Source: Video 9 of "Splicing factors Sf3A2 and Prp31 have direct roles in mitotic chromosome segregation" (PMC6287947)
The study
The authors deplete Sf3A2 or Prp31 by RNAi in cultured Drosophila S2 cells, or block them with antibodies in fly embryos, and examine mitosis; they also study the human versions in cultured human cells. They ask whether any part these proteins play in mitosis is separate from splicing.

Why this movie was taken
It follows living S2 cells treated with double-stranded RNA against Ndc80, a kinetochore protein involved in attaching chromosomes to spindle microtubules, for comparison with mock-treated cells and with cells depleted of Sf3A2 or Prp31. Histone-GFP (green) marks chromosomes and DNA; mCherry-tubulin (red) marks microtubules and also unassembled tubulin. Single panel; spinning-disk maximum-intensity projection of eight optical sections 1 µm apart. The methods give 2 min intervals, but the file's frame count suggests somewhat shorter ones. The printed clock (h:min:s from the start of imaging) runs from 00:00:00 to 01:46:08. No scale bar is visible.

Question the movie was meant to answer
How do the chromosomes and spindle behave over time in a dividing cell depleted of Ndc80, and does the cell progress through mitosis?

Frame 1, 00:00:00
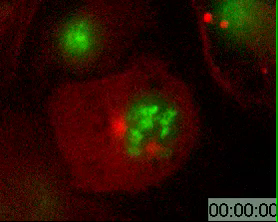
The central S2 cell is in prophase, preparing to build a spindle while its nucleus is still largely closed. Histone-GFP shows chromatin already condensed into separate thick clumps, set in a fainter haze of histone that ends at a rounded nuclear border. Unassembled mCherry-tubulin fills the cytoplasm but is weaker inside that border, so the envelope probably still keeps tubulin out. Two tubulin foci, one against the side of the nucleus and a dimmer one overlapping its edge in projection, are most likely centrosomes with small asters that have begun to separate. The neighbouring cell with a compact, diffuse histone signal appears to be in interphase.

Normally, once the envelope opens, microtubules from centrosomes and from around the chromosomes form a bipolar spindle. The Ndc80 complex, the outer kinetochore's main microtubule-binding element, holds the growing ends so that sister chromatids are pulled to opposite poles and align. Unattached kinetochores sustain the checkpoint that delays anaphase, and in other systems Ndc80 also helps recruit checkpoint proteins. Depletion could therefore leave chromosomes scattered and either prolong the arrest or weaken it. Condensation and the paired asters show that this cell has entered mitosis despite the RNAi; attachment has not yet been tested.

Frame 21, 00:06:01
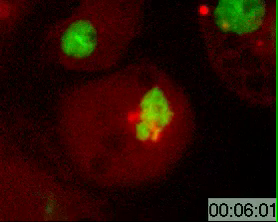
The cell has moved from prophase into prometaphase: its nuclear barrier has opened and microtubules can now reach the chromosomes. By clock 00:02:00 mCherry-tubulin had entered the formerly weaker nuclear region, while the soluble histone haze had lost its clear border. This fits envelope permeabilization; in Drosophila cells, membrane remnants often persist around the spindle.

By 00:06:01 the chromosomes form one compact, irregular mass, with tubulin overlapping it. Neighbouring nuclei sharpen at the same time, so a focus change contributes to the solid look, but the chromosome-occupied area has also shrunk. Microtubules pushing or motors gathering the chromosomes probably draw them in, which need not involve Ndc80; loss of the nuclear boundary could also contribute.

The two tubulin foci stay beside the mass and lie closer together than at the start, with no clear bipolar spindle between them. This is still early enough to be ordinary spindle assembly, so it cannot yet be assigned to Ndc80 loss.

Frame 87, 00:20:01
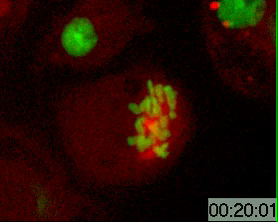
The cell is still in prometaphase: its two centrosomes come together instead of apart, while a larger microtubule array grows around them and carries the chromosomes outward without a plate. The two tubulin foci beside the mass approach steadily, their separation halving between 00:06 and about 00:12, and appear as a single focus from 00:16. Either the array has become temporarily monopolar, or the two poles lie one above the other in projection.

The compact chromosome mass loosens gradually until about 00:12, then opens faster. By 00:20:01 Histone-GFP resolves separate rods along an elongated region, several lying parallel to the microtubules. A microtubule bundle reaches past the lower chromosomes by about 00:14. By 00:20:01 the array fans both ways from the focus, with a second, weaker concentration at its lower end.

Growing microtubules and motors acting on chromosome arms are probably pushing the chromosomes apart. Without enough Ndc80, kinetochores would hold microtubule ends poorly and could not balance these forces into alignment. The scatter fits that, but slow normal congression remains possible, and kinetochores are unlabelled. No orderly separation into two chromatid sets is visible, so nothing indicates anaphase.

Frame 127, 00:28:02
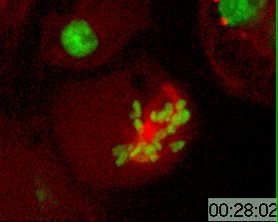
The cell remains in prometaphase, and its chromosomes are becoming more scattered as its microtubule array grows. At 00:22 to 00:24 the chromosomes around the central tubulin focus draw apart, leaving that focus exposed. By 00:26:02 separate rods lie on several sides of it, including one well away from the rest near the cortex. A thick microtubule bundle becomes clearer at the far upper end. Chromosomes lie along it to its tip at 00:26:02, but by 00:28:02 they lie nearer the focus and the tip is bare.

The shifting positions suggest that microtubule growth and motors on chromosome arms still move chromosomes, without stable kinetochore attachments to balance them into a plate, as expected if Ndc80 is low. Tilting of the array could explain some of the movement in projection. Dispersal, rather than alignment, about 26 minutes after envelope opening makes merely slow congression less likely. The focus is probably a pole, perhaps of an incomplete or distorted spindle. The chromosomes stay condensed and form no two orderly sets, so anaphase has not begun.

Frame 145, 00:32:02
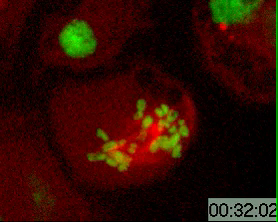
The cell is stretching its microtubule array into what may be a long two-poled spindle, and its chromosomes now lie in two loose groups rather than a plate. By 00:30:02 the lower chromosomes have shifted away from the bright tubulin focus, many as roughly parallel rods. By 00:32:02 they lie farther out around short tubulin streaks, with a broad microtubule band linking them to the focus. The other group surrounds the focus, supporting its reading as a pole; the streaks may mark a second one. The upper bundle thins into a faint arc along the cortex.

Sliding between overlapping microtubules probably lengthens the array, while weak kinetochore attachments offer little resistance and leave chromosomes to be carried poleward or outward. This resembles anaphase, but the groups are irregular, single chromosomes lie between and outside them, and no furrow appears. Prolonged prometaphase is more likely, although Histone-GFP alone cannot exclude some sister separation among the shorter pieces at 00:32:02.

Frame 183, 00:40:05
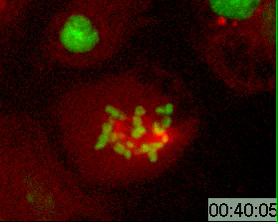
The cell stays in prometaphase, and its chromosomes drift back together around a two-poled array, so the split at 00:32:02 was not anaphase. The two groups persist until about 00:36. By 00:38:06 rods occupy the space between them, and by 00:40:05 chromosomes form a loose, narrower ring with one upright cluster near the middle. They remain condensed, with no furrow.

A second tubulin concentration becomes distinct among the chromosomes opposite the bright focus, strengthening the case for two poles. A microtubule wedge, clearest around 00:36, joins the bright pole to the nearby cortex and may help position it. The array stops lengthening: the distance between the two tubulin concentrations changes little while the line joining them turns.

Chromosomes that move away and then return without settling into a plate are probably carried by transient microtubule contacts and arm-directed forces, as weak kinetochore attachment predicts. Tilting could exaggerate the regrouping. Continued delay suggests, without proving, that the checkpoint still works.

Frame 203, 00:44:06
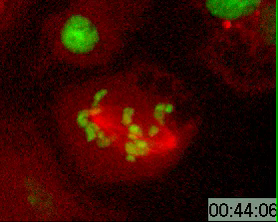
The cell's array now resolves into a clear two-poled spindle, still in prometaphase and still without a chromosome plate. The pole opposite the bright focus, vague at 00:40:05, gathers into a strong tubulin wedge by 00:44:06, and each wedge widens toward the other. Unlike before, the poles themselves move apart, modestly by 00:42:06 and faster by 00:44:06, to roughly one and a half times their starting separation.

Sliding of overlapping microtubules probably drives this, with few stable kinetochore attachments to resist it; long spindles are known from S2 cells lacking outer-kinetochore proteins. A tilted spindle swinging into the imaging plane could also lengthen it and sharpen the pole.

Some chromosomes collect in a rough column between the poles, but several lie around and beyond the newly distinct pole, and a few sit off the spindle's side. Building two poles has therefore not been enough to align the chromosomes, consistent with poor attachment. They remain condensed and no furrow appears, so anaphase is unlikely.

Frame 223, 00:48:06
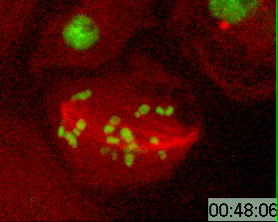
The cell drives its spindle poles farther apart until the spindle spans nearly the whole cell, yet its chromosomes still form no plate. The poles separate quickly through 00:46:06 and keep going to 00:48:06, ending about three-quarters farther apart than at 00:44:06. This sustained lengthening makes tilt alone an unlikely explanation. Sliding of overlapping microtubules may push the poles outward, with too few kinetochore attachments to resist. Excess tubulin addition at microtubule plus ends, proposed for the long spindles of Ndc80-depleted Drosophila cells [PMC1868777], would also fit; tubulin intensity cannot separate the two. Pulling at the cortex could add force: one pole has drawn out into a narrow bundle reaching the cell's edge, and the other, still compact at 00:46:06, now looks broader and fainter near the opposite edge.

Chromosomes beside that broader pole travel outward with it, while the central column loosens into separate rods and rounded pieces and others lie off the spindle's side. The elongation resembles anaphase B, and the smaller pieces could include separated sisters, but with no two orderly sets, decondensation or furrow, prolonged prometaphase remains more likely.

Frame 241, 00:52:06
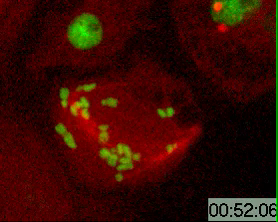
The cell's overlong spindle stops lengthening and bends, still without aligning its chromosomes. By 00:50:06 the microtubule band bows sideways between the poles, and by 00:52:06 it forms a broad V, with one arm running to the cortex and the other to the chromosome-surrounded pole. The pole-to-pole distance no longer grows and may shrink slightly, so the spindle has probably met the limits of the cell. Continued sliding against poles held near the cortex would compress and buckle it, although uneven cortical pulling or spindle rotation could also bend it.

Tubulin signal weakens at the bend, where the central chromosomes gather into a loose cluster by 00:52:06, probably carried there with the microtubules. This is not a plate: several chromosomes crowd the broader pole, including one pair beyond it, while others stay far off the spindle. They remain condensed, and no furrow forms despite the elongation, so prolonged prometaphase is still the better reading than anaphase.

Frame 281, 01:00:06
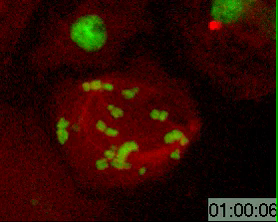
The cell's bent spindle begins to shorten and its microtubules fan out, while its chromosomes spread further, still in prometaphase. At 00:54:06 the spindle is one continuous curved band. By 00:56:06 the arm toward the chromosome-surrounded pole has broadened, and by 01:00:06 that pole shows only fine strands spreading on either side, with one thin curved strand still leading toward the brighter arm. This pole slides along the cortex while the other stays anchored, so the straight distance between them falls by about a seventh. Splaying of the bundle, with some depolymerization, would dim the arm this way; tilt could contribute.

Chromosomes appear partway along the brighter arm by 00:56:06 and lie near its cortical pole by 00:58:06. This looks like transport along microtubules, perhaps by motors or lateral contacts, which need not require Ndc80. Others stay near the fanned arm or far off the spindle.

Several two-lobed chromosomes keep their form, notably one isolated pair that hardly moves. Together with persistent condensation and no furrow, this favours continued delay over anaphase or mitotic exit.

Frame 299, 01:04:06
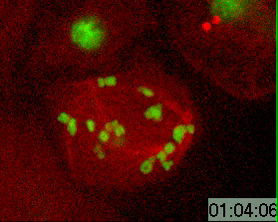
The cell's bent spindle loosens further and its central chromosome cluster breaks up, so the cell is still in prometaphase rather than dividing. Between 01:00:06 and 01:02:06 the curved mass at the bend disperses. Several chromosomes then lie in a row along the brighter microtubule arm, and by 01:04:06 the row sits closer to the cortical pole. This strengthens the case for transport along microtubules, by motors or lateral contacts, without stable Ndc80-dependent attachment. Others regroup loosely on the far side, so no plate forms.

The brighter arm thins, while a second strand from the same pole becomes distinct along the cortex by 01:04:06, suggesting its microtubules are splaying into a fan. Fine strands also converge on the opposite pole at both 01:02:06 and 01:04:06, so that half-spindle is weak but still present. The poles draw slightly closer together.

Chromosomes stay condensed, many still two-lobed, with no furrow. About an hour after envelope opening, the delay probably still reflects an active checkpoint.

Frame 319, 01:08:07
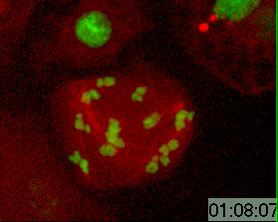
The cell again joins its two poles with a clear curved band of microtubules, and it remains in prometaphase. At 01:06:07 the band runs from the pole opposite the cortical one, past the central chromosomes and along the lower side to the cortical pole. By 01:08:07 the half toward the central chromosomes is a distinct bundle, while the half near the cortical pole has faded to faint strands beside a bright focus. Changing growth and bundling along one arched spindle could shift strength between its halves. Neighbouring nuclei are sharper than at 01:04:06, so focus or spindle tilt probably contributes to the band's clarity.

Several chromosomes regroup into an upright central cluster, while others stay near both poles and the cortex, so this is not a plate. One two-lobed chromosome turns markedly between the poles, and a pair slides along the cortex, mostly after 01:06:07. Such turning and drifting fits chromosomes lacking stable, opposed kinetochore attachments, as expected with low Ndc80.

Many keep paired lobes, and at least one already shows four, probably still-joined sisters whose arms are parting. No furrow forms, supporting continued delay.

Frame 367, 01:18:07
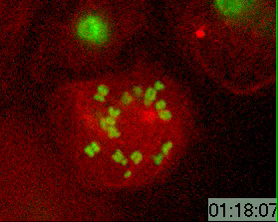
The cell draws its overlong spindle further inward while it stays in prometaphase. The cortical pole withdraws from the cell's edge, fastest from 01:08:07 to 01:12:07 and then more slowly, ending as a compact tubulin focus, with short microtubules around it, well inside the cell. A curved band still joins the two poles at 01:10:07, but by 01:12:07 to 01:14:07 it has dispersed, leaving diffuse signal near the opposite pole. By 01:18:07 a bundle starts to reappear there. The poles' separation falls by roughly three-tenths, although the opposite pole is poorly defined. Lost cortical pulling or weakening overlap microtubules could explain this. Tilt probably adds to it, since neighbouring nuclei blur late on.

By 01:16:07 chromosomes form an open arc around the retreating pole, and others stay scattered across the cell. Microtubules and motors pushing on arms could hold them off without stable kinetochore attachment.

Several chromosomes now show four lobes or a cross shape, as expected when sisters remain joined at the centromere while their arms separate. This strengthens the case against anaphase. About 76 minutes after envelope opening, with no furrow, the checkpoint is probably still active.

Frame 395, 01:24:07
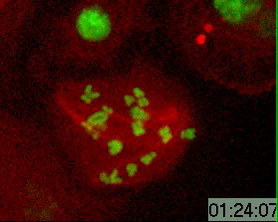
The cell re-extends its spindle but remains in prometaphase, about 82 minutes after envelope opening. A straight microtubule bundle, already clear at 01:20:07, runs inward from the opposite cortex to the chromosomes, and its outer end reaches farther toward the cell's corner by 01:24:07. After 01:20:07 the retreated pole moves back toward its own cortex and spreads into a wedge, and by 01:24:07 curved strands again run between the two ends. The distance between them grows by about half, so the inward collapse was temporary. Renewed sliding, microtubule growth or cortical pulling could drive this. A neighbouring nucleus comes back into focus, so part of the change may be optical.

Chromosomes again rearrange without forming a plate. The open arc around the pole breaks up: some collect in a short column on the pole's inner side, several line the lower cortex, and one pair lies at the cell's edge beyond the pole from 01:22:07. This continued wandering fits weak, transient microtubule contacts.

Cross and V shapes become clearer, including an isolated chromosome whose arms splay by 01:24:07. Arms separating while centromeres stay joined would be expected during long arrest. With no furrow or decondensation, the checkpoint is probably still holding.

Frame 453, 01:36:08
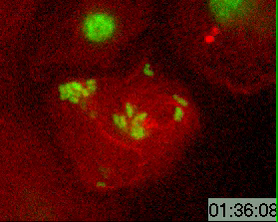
The cell now appears to release its sister chromatids, after about 85 minutes of prometaphase. Crosses still dominate at 01:26:07; by 01:28:07 to 01:30:07 they open into parallel rods and V shapes, and from 01:32:07 many thinner single rods lie apart. Chromosomes throughout the cell make this change within about six minutes, which suggests a cell-wide trigger: separase, after checkpoint release or slippage. Gradual cohesion fatigue is less likely, because in human cells it depends on tension across attached sisters [PMC3149067], which low Ndc80 should reduce, but it is not excluded.

The chromosomes gather mainly into two groups: one compacts at the cortex by the far pole, while rods cluster around the tubulin focus of the other by 01:36:08. Motors or lateral contacts may carry them poleward despite low Ndc80; forces of the kind that move fragments without kinetochores have been proposed in S2 cells lacking kinetochore proteins [PMC2537813]. The arched spindle persists as curved bundles across the cell, but its focus moves inward from the cortex and the poles come closer, so this is not anaphase B-like elongation.

Several rods remain stranded near the cortex. With chromatin still condensed and no furrow, a disordered anaphase is plausible but exit is not established.

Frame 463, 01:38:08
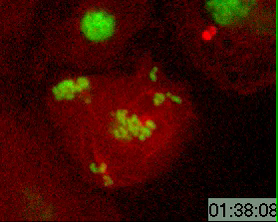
The cell is gathering its chromatids more tightly at the two poles, which strengthens the case for a disordered anaphase without establishing mitotic exit. Around the central tubulin focus, the separate rods of 01:36:08 now form a larger cluster of rounded, touching lobes, and the group at the far cortex has merged into a few smooth lobes. Minus-end-directed motors or lateral contacts could carry chromatids poleward despite low Ndc80. Merging of neighbours could also mean that chromosome surfaces are becoming sticky, as happens at exit in other cells. Some of the added chromatin, and the clearer pieces at the lower cortex, may simply have come into focus, since a neighbouring nucleus sharpens too.

One thick chromosome moves inward from the cortex within two minutes, while others stay stranded near the edge, so segregation remains incomplete. The long curved microtubule bundles fade to finer strands, but a short bright bundle now ends on the stranded pieces at the lower cortex, so even they still contact microtubules. There is no central spindle bundle or furrow, and Histone-GFP shows no clear decondensation.

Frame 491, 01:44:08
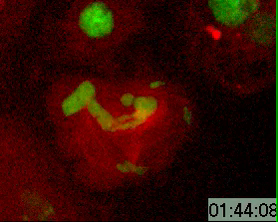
The cell is probably leaving mitosis: its separate chromatids fuse into smooth, continuous chromatin. By 01:40:08 the lobes around the central pole form a thick bar. By 01:42:08 the bar lengthens and an arm extends toward the cortical group, which it meets, at least in projection, by 01:44:08. Histone-GFP becomes smoother and dimmer there while a neighbouring nucleus stays bright, so early decondensation is more likely than bleaching. Falling Cdk1 activity would allow chromosome surfaces to cluster this way, making a continuing arrest less likely than at 01:36:08.

Segregation has failed to give two clean sets: the chromatin thins into two strands between its larger masses, as stretched or lagging chromatids would. One chromosome rounds into a smooth ball, and others stay isolated at the cortex, where they could form micronuclei.

Microtubules concentrate along the chromatin near the pole, and a wedge reaches the lower stranded pieces by 01:44:08. The cell outline changes, but no clear central spindle or paired furrow shows cytokinesis.

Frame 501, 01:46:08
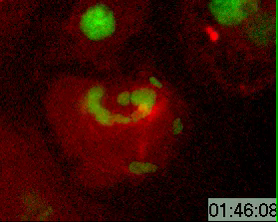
The cell continues to merge its chromatids, now drawing the two main chromatin masses together, which fits disordered mitotic exit rather than segregation. The mass at the far cortex pulls inward and bends, joining the rest as a smooth, open crescent. The two strands in the thin stretch give way to one beaded link. Chromatin clustering, or recoil of stretched chromatids as spindle forces fall, could draw the masses together, although the crescent's blurred outer edge suggests that tilt contributes.

The lower stranded pieces become one smooth oval, and other small pieces remain separate near the cortex, as possible micronucleus precursors. Tubulin stays concentrated beside the near-pole mass, while the wedge toward the oval narrows to a faint streak.

The cortex near one stranded piece draws inward, but no paired furrow or central spindle appears. This Ndc80-depleted cell thus built two poles, never aligned its chromosomes, and separated sisters only after a long delay; completed exit, nuclear re-formation and cytokinesis are not shown.

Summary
In a normal division, kinetochores use Ndc80 to hold microtubule ends, so that sister chromatids face opposite poles, align and satisfy the checkpoint. This cell, treated with Ndc80 dsRNA, condensed its chromosomes (prophase at 00:00:00), opened its nuclear barrier by about 00:02 and built microtubules, but never formed a plate. Its two centrosomal foci came together, appearing as one by 00:16, while chromosomes scattered from about 00:12, split into two loose groups by 00:32 and drifted back by 00:40. A clear two-poled spindle emerged by 00:44, lengthened across the cell by 00:48, and buckled by 00:52. It then shortened to about half its peak length by 01:18 and re-extended by 01:24. Sliding or excess microtubule growth, meeting little kinetochore resistance, probably drove the elongation, while motors or lateral contacts probably moved chromosomes. Sisters stayed paired, with arms splaying, until about 01:26, then came apart across the cell into single rods by 01:32 to 01:36. Chromatids gathered unevenly near the poles and fused into smooth chromatin from 01:40, leaving several pieces at the cortex by 01:46. This probably marks disordered mitotic exit; no cytokinesis is seen.

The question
The movie answers partly. Chromosome behaviour is clear: they condense, scatter and never align (00:32:02, 01:00:06, 01:24:07), although the cell builds two poles and an overlong, unstable spindle (00:44 to 00:52). In the control movie, by contrast, one S2 cell forms a bipolar spindle and plate by 00:17:34 and separates sisters in two clean sets between 01:01:36 and 01:03:36, roughly 55 minutes after envelope opening. Scattered chromosomes and long, bent spindles are the known result of Ndc80 depletion in Drosophila cells [PMC1868777, PMC2537813]. Poor end-on attachment explains this well, but kinetochores are unlabelled. The cell does progress, after about 85 minutes of prometaphase: sisters separate between 01:26 and 01:36, and chromatin merges by 01:46:08. Near-simultaneous separation followed by chromatin fusion favours checkpoint release or slippage over cohesion fatigue. Whether the checkpoint works fully without Ndc80 is disputed: one S2 study found cyclin B still high and inferred an engaged checkpoint in cells depleted of this class of proteins [PMC2537813], another inferred that it may be inactive [PMC1868777]. The long delay here suggests at least partial function. Completed exit and cytokinesis are not shown, and this is one cell compared with one control, without a measure of depletion.

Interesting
1. The spindle elongated while sisters still appeared paired, buckled, shortened from about 00:50 to 01:18, then re-extended by 01:24. Kinetochore attachments may normally restrain sliding or microtubule growth. The length changes are fairly certain, though tilt contributes; the cause is a guess. Full 3D pole tracking with tubulin photobleaching marks, with co-depletion of the sliding kinesin Klp61F or cortical dynein regulators, would test it.

2. Arms splayed into crosses long before sisters came apart (first crosses about 01:06, common by 01:16; separation 01:26 to 01:32). Arm cohesion may loosen during delay while centromeres hold. I am confident of the shapes, but not of the final trigger. Imaging cyclin B-GFP with a centromere marker, with and without separase depletion, would distinguish checkpoint release or slippage from cohesion fatigue.

3. Scattered chromatids fused into a crescent, leaving separate pieces at the cortex (01:40 to 01:46). Clustering at exit may rescue nearby chromatids and strand distant ones as micronuclei. The merging is clear; the micronuclei are speculative. Longer imaging with a lamin marker would show whether each piece forms its own envelope.

